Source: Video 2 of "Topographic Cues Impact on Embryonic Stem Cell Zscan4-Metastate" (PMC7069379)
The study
The authors grow mouse embryonic stem cells on gelatin-coated PDMS that is either flat or carries parallel nanoscale ridges and grooves, and ask how surface topography relates to cell organization and to the activity of the Zscan4 gene.

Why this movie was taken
It is one of three time-lapse movies, one per surface. By file order this one should be the ps-350 surface (ridges and grooves about 350 nm wide, about 150 nm deep), but the file has no label and ps-700 (about 700 nm) cannot be fully excluded. The cells carry an Emerald green fluorescent reporter of Zscan4 expression; green is overlaid on the grayscale transmitted-light image. The medium contains retinoic acid. Single panel, 10x objective, widefield. Imaging started about 1 h after seeding, at 2 frames per hour for a stated 72 h; this file has 130 frames and no printed clock. The scale bar is probably 100 µm, as in the matching figure.

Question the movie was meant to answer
On this surface, how do the cells arrange themselves over time, and where and when is the Zscan4 reporter seen?

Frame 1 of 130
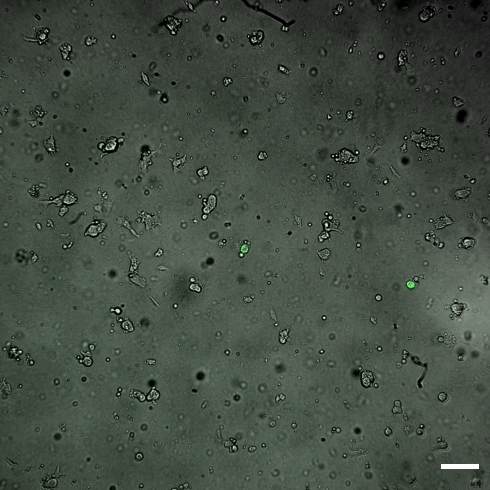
Mouse embryonic stem cells are settling as a sparse population of single cells and small clumps, about an hour after seeding. They grip the gelatin-coated PDMS, probably through integrins, and actin-driven protrusions spread them; E-cadherin normally holds neighbours together in compact colonies. Ridges can bias where adhesions form and so shift the balance between spreading along the surface and clustering, which is what this experiment probes.

Zscan4 is known from the two-cell embryo and from brief bursts in a few percent of cultured stem cells, where it supports telomere maintenance and genome stability. Retinoic acid can raise that fraction. Emerald reports Zscan4 expression, but a stable fluorescent protein can outlast the burst itself.

Attachment is uneven: some cells remain round, others have flattened with pointed protrusions, and a few are slender spindles. Several spindles share an oblique axis, perhaps an early response to the ridges, which 10x cannot resolve, but many cells point elsewhere. The clumps probably survived dissociation, since an hour is too short for growth by division. Only two cells, both compact and rounded, are clearly Emerald-positive; they probably switched the reporter on before seeding. Their roundness could mean incomplete attachment or poor health, so it does not yet link shape to Zscan4.

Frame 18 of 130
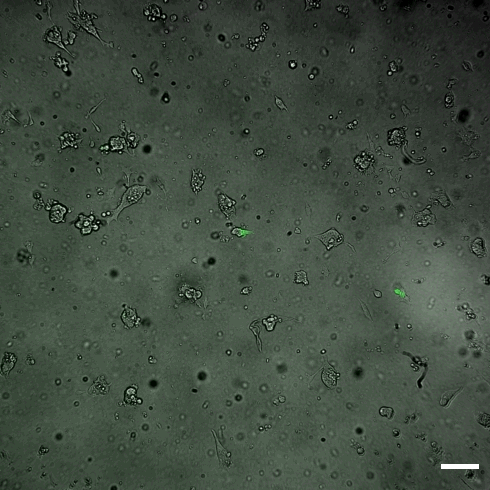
The cells have moved from settling to spreading and crawling over about 8.5 hours, as integrin adhesions presumably mature and actomyosin pulls against them. Many now show pointed ends or long tails. One teardrop-shaped body, roughly 50 µm across if the scale bar is 100 µm, is too large for a single cell and is probably a compact clump; it trailed a thin tail, then lost it and flattened into a broad, several-cornered shape, so elongation here is reversible. Long axes still point in different directions, weakening the idea of an early response to the ridges. Other compact clumps persist beside the spread cells, and their uneven outlines suggest that cell-cell adhesion and spreading are still competing.

The same two Emerald-positive cells remain, and no clear new ones have appeared. Both have left the round state, one flattening early and the other becoming pointed later, so their initial roundness was probably incomplete attachment rather than dying. Spreading has therefore not extinguished the reporter, although persistent Emerald cannot show that Zscan4 is still being transcribed. The flatter cell's dimmer, patchier signal could reflect thinning as much as reporter loss.

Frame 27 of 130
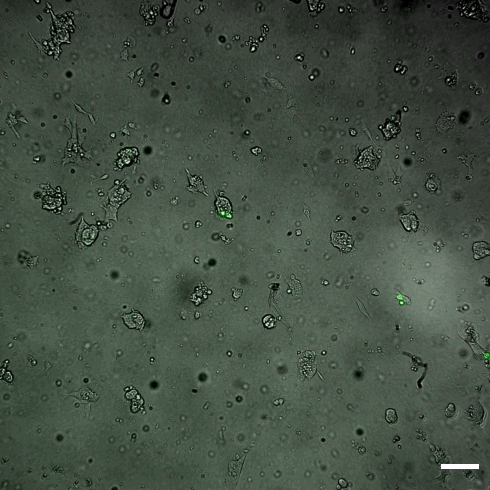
Cell-cell adhesion is now gaining on individual spreading, and one Zscan4-reporter cell has been drawn into that process. Over about 4.5 hours, the pointed Emerald-positive cell retracted its protrusion, rounded beside an unlabelled clump, then appeared as two bright bodies that settled against the clump's edge. Rounding followed by two bodies fits mitosis, which would pass stable Emerald to both daughters, but blebbing or fragmentation would look similar at this resolution. E-cadherin contacts probably hold them there; that clump itself has not visibly switched on Zscan4.

The other labelled cell shortened from a spindle into small bright lobes, so poor health is again possible for it, despite its earlier spreading. A third signal came in at the field's edge over about the last hour, beside a spread unlabelled group, so entry from outside is more likely than new expression. One left-hand clump carries Emerald barely above background.

Several clumps are denser, yet one compact cell or small cluster flattened into a thin sheet, and spindles still lack a common axis.

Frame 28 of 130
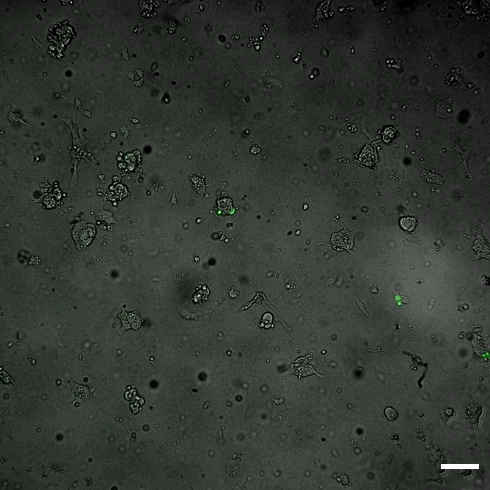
The clumps are still switching between rounding up and spreading, with no net winner. One flattened group beside the upper-left clumps contracted into rounded lobes, and two neighbouring right-hand clumps are now joined by a short bridge, while others pushed out pointed corners. Actomyosin tension and E-cadherin probably drive the compaction, integrin-based protrusion the spreading. So much remodelling, with an abrupt drop in background, suggests a recording pause: the cells changed about as much as they usually do in one to two hours. The file is also about 14 frames short of 72 h.

The two Emerald-positive bodies under the central clump have moved apart to opposite sides of its base. That favours two separate cells, probably daughters, over fragments of one. The lobed labelled cell and the one at the field's edge keep their signal.

Faint Emerald is now plainer in a left-hand clump. It was already just detectable there before the background fell and is no brighter now, so the change has revealed weak Zscan4 reporter rather than marked its start. Two small cells just above the clump are only now emerging from background.

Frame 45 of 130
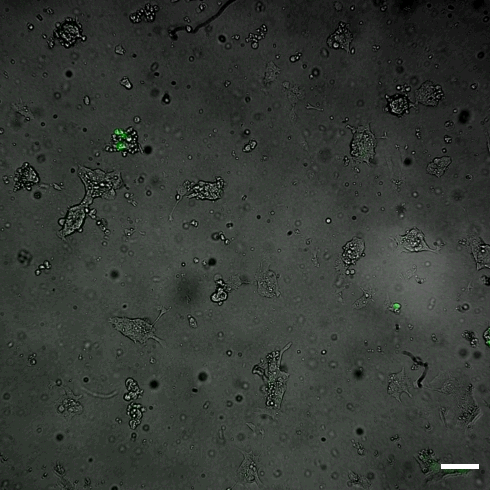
The mES cells are now building larger groups by migrating and fusing clumps, while Zscan4 expression turns over within them. Over about 8.5 hours, a left-hand clump joined a spread neighbour, and the clump below reached it with a process that thickened into a bridge. Such contacts are probably made by protrusions, then secured by E-cadherin. Merged groups lie in different directions, so no ridge-guided axis is evident.

The faint left-hand Emerald brightened steadily after the background drop, about eightfold at its peak, making new Zscan4 expression the likelier explanation. The small labelled cells above also brightened and then joined that clump, so its labelled area grew partly by recruitment.

The central clump's two labelled bodies drew together as it merged with a neighbour, kept full brightness for another hour or more, then went out one after the other within about an hour. That is far too fast for dilution of a stable protein, and the clump itself stayed in view, so lysis is likely; in other cultures strongly labelled Zscan4 cells are prone to die (PMC4834046). From the middle of the interval Emerald also emerged in a spread group at the lower right corner.

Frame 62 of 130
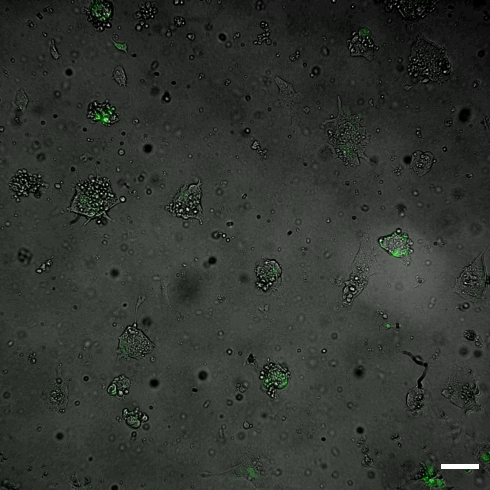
Zscan4 expression is now starting in many separate colonies, rather than spreading from one source. Over about 8.5 hours, the right-hand clump retracted its corners and rounded, then Emerald brightened along its margin. The lower central clump gained signal as it shortened into a ball, and an upper-left clump became labelled as it migrated. Retinoic acid is a plausible shared trigger, with each colony responding at its own time; some neighbours remain dark, which argues against a simple imaging change.

Compaction stacks cells and could intensify the signal, but a flat, long-tailed group at the bottom and a small pointed cell near the top are also labelled, so roundness is not required.

The left-hand bridge widened until both clumps became one broad colony, probably through E-cadherin contacts and actomyosin tension. Its Emerald is still faint. No common axis has emerged.

The lobed labelled cell shrank to a speck, making death likely; the edge cell's signal is gone, perhaps because it left the field.

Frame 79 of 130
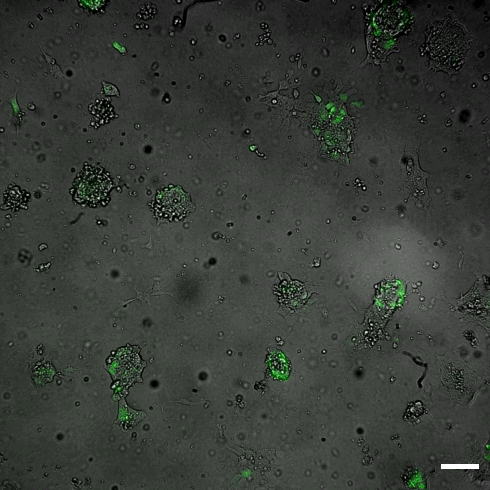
Zscan4 expression is now switching on cell by cell inside established colonies, and it is not tied to rounding. Over about 8.5 hours, the flat, spiky colony at upper right went from faint signal to many discrete Emerald-bright cells, mostly in the second half. Stacking cannot easily explain that, so new expression is likely. A pointed cell near the left edge also became labelled, and the one near the top became two bright bodies, probably by division. Turnover continues: the left-hand clump labelled earliest lost its bright cells one after another until a single one remained, and that vanished in the last hour. Death or shedding of labelled cells fits this better than slow reporter decay.

Colonies keep fusing, probably through E-cadherin. The right-hand labelled clump docked onto a dark, spread neighbour; Emerald stayed in the rounded head and the tail remains essentially dark. At upper right, a small tailed group with a few labelled cells docked onto a round colony whose far rim was already faintly labelled, so contact did not start expression there. At lower left, three clumps linked into a chain whose last member spread as it brightened, while the lower central clump tightened into a bright oval. The broad left-hand colony retracted its protrusions and rounded. Axes still differ, giving no sign of ridge guidance.

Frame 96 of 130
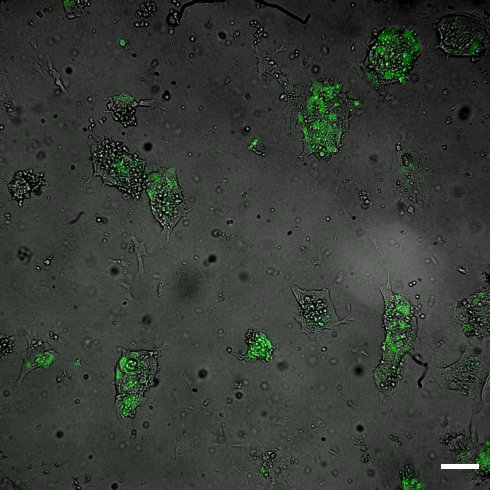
Zscan4 expression is broadening within colonies, and it continues as they stretch out. Over about 8.5 hours, the docked right-hand pair fused into one column. Its Emerald, first confined to the rounded head, appeared as separate patches through the middle and then reached the formerly dark tail. Labelled cells may have moved in as the head stretched, but new expression probably contributes, because other colonies also brightened: the spiky upper-right colony, which did not fuse, and the round one above it, whose signal spread from its rim through most of its area after it took in the tailed group. The upper-left pair touched only late and remains distinct.

The lower-left chain contracted into a single block, presumably through E-cadherin and actomyosin. Several merged colonies now have roughly parallel long axes, so ridge guidance becomes more plausible, although fusion of clumps in a line also elongates colonies and other groups differ.

Turnover persists: the labelled pointed cell near the left edge shrank to a bright dot within about 2.5 hours, and the dot was gone about three hours later. Near the top, one of the two bright bodies vanished within half an hour and the other became a round spot. Such losses fit death of labelled cells.

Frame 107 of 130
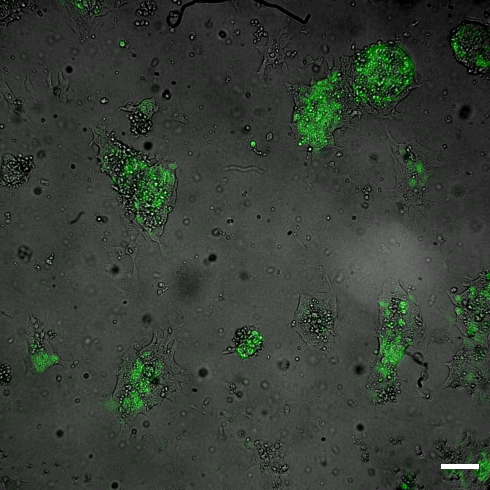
Colonies are being drawn together while Zscan4 expression rises both in rounded, stacked colonies and in flat cells. Over about 5.5 hours, the round upper-right colony shifted toward its spiky neighbour. Protrusions from both crossed the gap first and the bodies then narrowed it to a thin unlabelled seam, so actomyosin traction along these contacts probably pulls them together. At upper left, the pair that had only touched became one broad colony, presumably through E-cadherin.

A few Emerald-positive cells in the thin group below the upper-right colonies brightened while still spread, which stacking cannot explain, so new expression is likely. Discrete cells also lit up in the right-edge colony. The corner colony brightened as it rounded, so thickening may contribute there. The spread colony left of the long column carries only a few weak spots, which dimmed further, so shared medium does not synchronise the response.

The column's Emerald is now strongest mid-length and weak in its tail, through reporter loss or rearrangement. The lower-left block fanned out again and the upper-left merger is broad, weakening the case for ridge alignment.

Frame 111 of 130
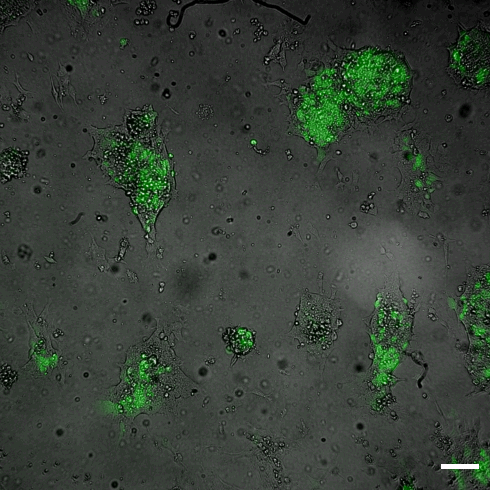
The colonies are now closing their last gaps, and Zscan4-positive cells of neighbouring groups come to lie side by side. Most of the change falls between the first two frames, which differ about as much as frames two hours apart, so a second recording pause is likely and the nominal 2 hours is a minimum. Across that step the round upper-right colony lost its circular outline and broadened against its spiky partner. Emerald-bright cells then met across part of the junction while a darker seam remained along the rest, so contact is firm but mixing is not shown. New E-cadherin contacts probably let the boundary relax. The spiky colony also sent out a labelled protrusion at its free end.

The small clump at upper left docked onto the broad colony below, keeping its own patch of Emerald, while that colony stayed bright mainly along one side. Docking therefore neither silences nor visibly spreads expression here.

In the thin group below the upper-right pair, labelled cells separated into a chain and more became visible, which fits continued expression in flat cells, with movement contributing. The corner colony regained a spiky margin without losing signal, so its earlier rounding was reversible and Emerald does not depend on it.

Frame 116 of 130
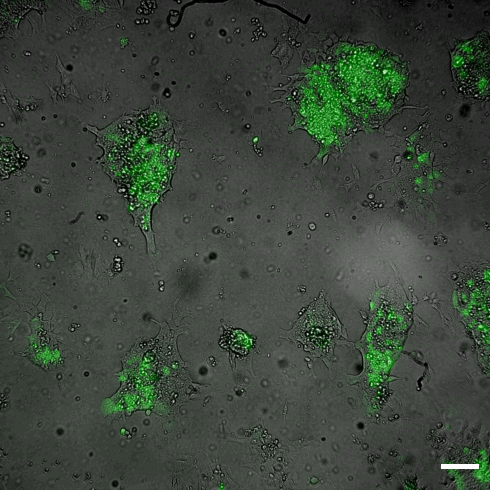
The colonies are now consolidating within themselves while probing outward for new contacts. Over about 2.5 hours, the broad upper-left colony absorbed the docked clump into a smoother outline, probably as E-cadherin contacts spread and cortical tension evened the edge. It also drew its lower end into a long tail containing Emerald-positive cells, so pulling together and stretching out occur in one colony.

The dark colony beside the column became pointed and extended processes toward it; the column sprouted side protrusions, and the two appear to touch by the end. In earlier fusions such contacts came first. The dark colony remains far dimmer, though weak Emerald spots are multiplying in its core rather than on the side facing the column, as expected if it is starting its own expression.

The upper-right pair sent spikes out around much of its margin, some toward the thin labelled group, and a seam still divides part of it. Faintly labelled, spread cells appeared at the left edge, by new expression or entry. The corner colony rounded again, keeping some Emerald. Protrusions point many ways, giving no clear sign of ridge guidance.

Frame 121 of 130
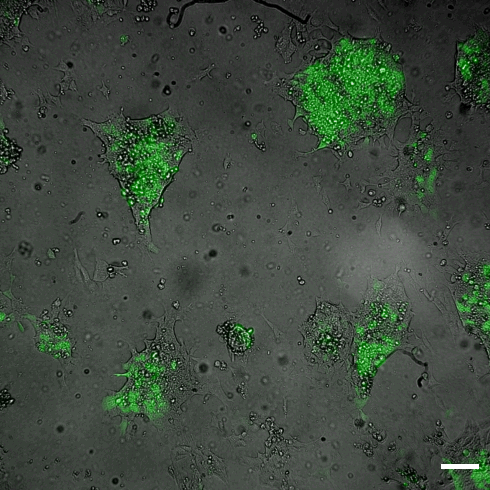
The colonies are turning tentative contacts into broad junctions, although not every first contact holds. The dark colony withdrew the processes that had touched the column and rounded up, leaving a gap for about an hour. The column then widened, and the two now lie flank to flank. The earlier touch was therefore reversible, probably because its E-cadherin contacts were too few to resist cortical contraction. The dark colony's core Emerald is still weak, but it rose while the gap was open, so its cells are switching on Zscan4 without needing firm contact with the column; the rounding may add some apparent brightness.

In the upper-right pair, the seam faded over the second half of the interval, leaving one nearly continuous Emerald-positive mass. That supports real fusion now, though stacked cells could hide a remaining boundary.

The upper-left colony shortened its tail and pulled into a triangle with inward-curved edges between anchored corners, the shape expected of actomyosin tension against adhesions. At the left edge, labelled spread cells brightened as the neighbouring small colony compacted and extended a labelled process toward them. The colonies' axes still differ, giving no clear sign of ridge guidance.

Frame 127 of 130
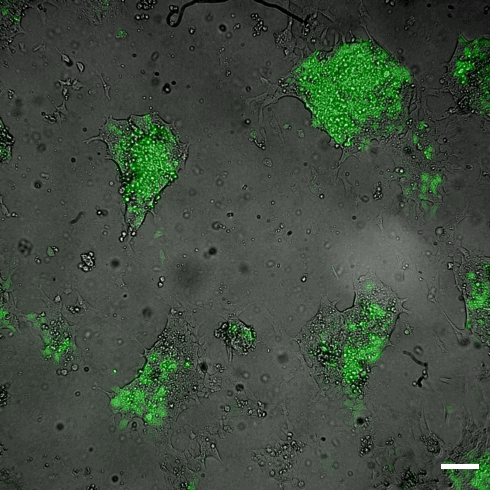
The column and the dark colony have now turned their flank contact into a real merger, while keeping unequal Zscan4 states. Over about 3 hours, the gap between them closed within the first half and their outer edges became one contour, with only a notch at the top. New E-cadherin contacts probably let tension act across both. Emerald is still about three times brighter on the column side, with a dim strip near the old boundary, so there is little sign of cell mixing. Spots in the formerly dark half keep increasing, as they did before contact, so the merger need not be the cause.

The upper-left colony pulled in its side corner and shortened its tail. Labelled cells now lie separately just beyond the tip, so they probably detached as it retracted, showing how Emerald-positive single cells can arise without new expression. The upper-right mass stays continuous, supporting its fusion; it lost its labelled spikes while unlabelled cells fanned out on one flank.

The small central clump's bright rim faded to patches as it widened, through reporter loss or rearrangement. Colony axes still differ, giving no clear sign of ridge guidance.

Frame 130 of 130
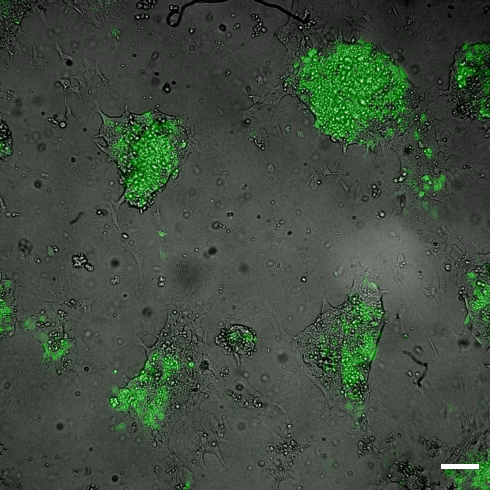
The colonies end the recording by pulling themselves into tighter, smoother shapes and leaving individual cells behind. Within the last half hour the upper-left colony's tail collapsed into a blunt end, leaving thin, unlabelled cells stretched below. So sudden a retraction suggests that its tip adhesions failed under actomyosin tension. Below the upper-right mass, a process lengthened, then a separate spindle lay beyond a shortened spike, so a cell probably broke away as the margin withdrew.

The column and dark colony drew in their right-hand corner and flattened the top notch into a taut, triangular outline, as expected if they now share tension. Their Emerald boundary is softening: the column side is still brighter, but only about twofold near the junction, and labelled spots now occupy much of the other half's core. Continued expression there is likely, and contraction that stacks cells and draws the halves together may add to it.

By the end, scattered cells have become a few large colonies, most with Emerald-positive cells but in very different proportions, both compact and spread. Their axes remain mixed; any effect of the ridges must be judged against the flat surface.

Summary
Mouse embryonic stem cells attach, crawl and join into colonies, presumably through integrin traction, actomyosin tension and E-cadherin contacts. Zscan4 expression rises alongside, probably helped by retinoic acid, which raises the Zscan4-positive fraction in other cultures (PMC6979039). Times are nominal, from imaging start; abrupt changes near 13 h and 53 h suggest recording pauses, perhaps of one to two hours each.

At 0 h, the cells were scattered singles and small clumps, and only two were clearly Emerald-positive. Over the first 13 h they spread, retracted and clustered reversibly. By 22 h clumps were fusing through bridges, and a faintly labelled left-hand clump had brightened. Between about 22 and 30 h several separate colonies switched on the reporter. By 39 to 47 h discrete Emerald-positive cells filled parts of both compact and spread colonies, while most of the earliest labelled cells had vanished.

From 53 to 64.5 h large colonies merged. The upper-right pair became one nearly continuous labelled mass, and the column joined a much dimmer neighbour that was slowly lighting up on its own. Retracting margins left single cells behind. The clearly labelled area grew from under 0.1% to about 10% of the field, doubling roughly every 6 h between 25 and 53 h. Division once per cell cycle, typically about 12 h, would be too slow, so new expression and brightening must add to growth.

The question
The movie answers this partly. The cells went from scattered singles and clumps (frame 1) through dynamic small clusters (frame 28) to a few large colonies, made at least partly by fusion (frames 79 to 130). They formed no lasting common axis; rough alignment near frame 96 did not persist.

The reporter was rare at first, appeared in several colonies by frame 62, and was widespread but uneven by frame 96. It was strongest in large colonies at the end, yet also present in flat and single cells. Stable Emerald and cell stacking blur its onset and level. The paper's other two recordings rise on a similar schedule and end with a similar labelled share of the field, about 9 to 10%. By eye, colonies in the first of them, by file order the flat surface, spread into thinner, broader sheets than here. With one field per surface, and surface identity uncertain, none of this can be attributed to the ridges.

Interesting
1. The dark colony beside the column began to gain Emerald while a gap still separated them, and kept gaining after they merged (frames 112 to 130). Each colony may therefore reach Zscan4 expression on its own schedule rather than by a signal passed on contact. Confidence is moderate, since the signal was weak and compaction may add to it. Mixing nuclear-labelled colonies and tracking their cells for days would test this.

2. Many early labelled cells were lost: two bodies in the central clump went out within about an hour (frames 35 to 37), and the left-hand clump, a top cell and a left-edge cell lost theirs stepwise (frames 64 to 90). Strong Zscan4 activity is linked to cell death elsewhere (PMC4834046), so selective death or expulsion may limit the population. Confidence is moderate for loss, low for death. Confocal stacks with a death dye would test this.

3. Retracting colonies left behind labelled and unlabelled cells (frames 116 to 130). Shedding could seed new colonies, and the unlabelled spread cells might be differentiating in retinoic acid. Detachment is moderately likely; differentiation is a guess. Lineage tracing plus Oct4 and Gata6 staining would test both.

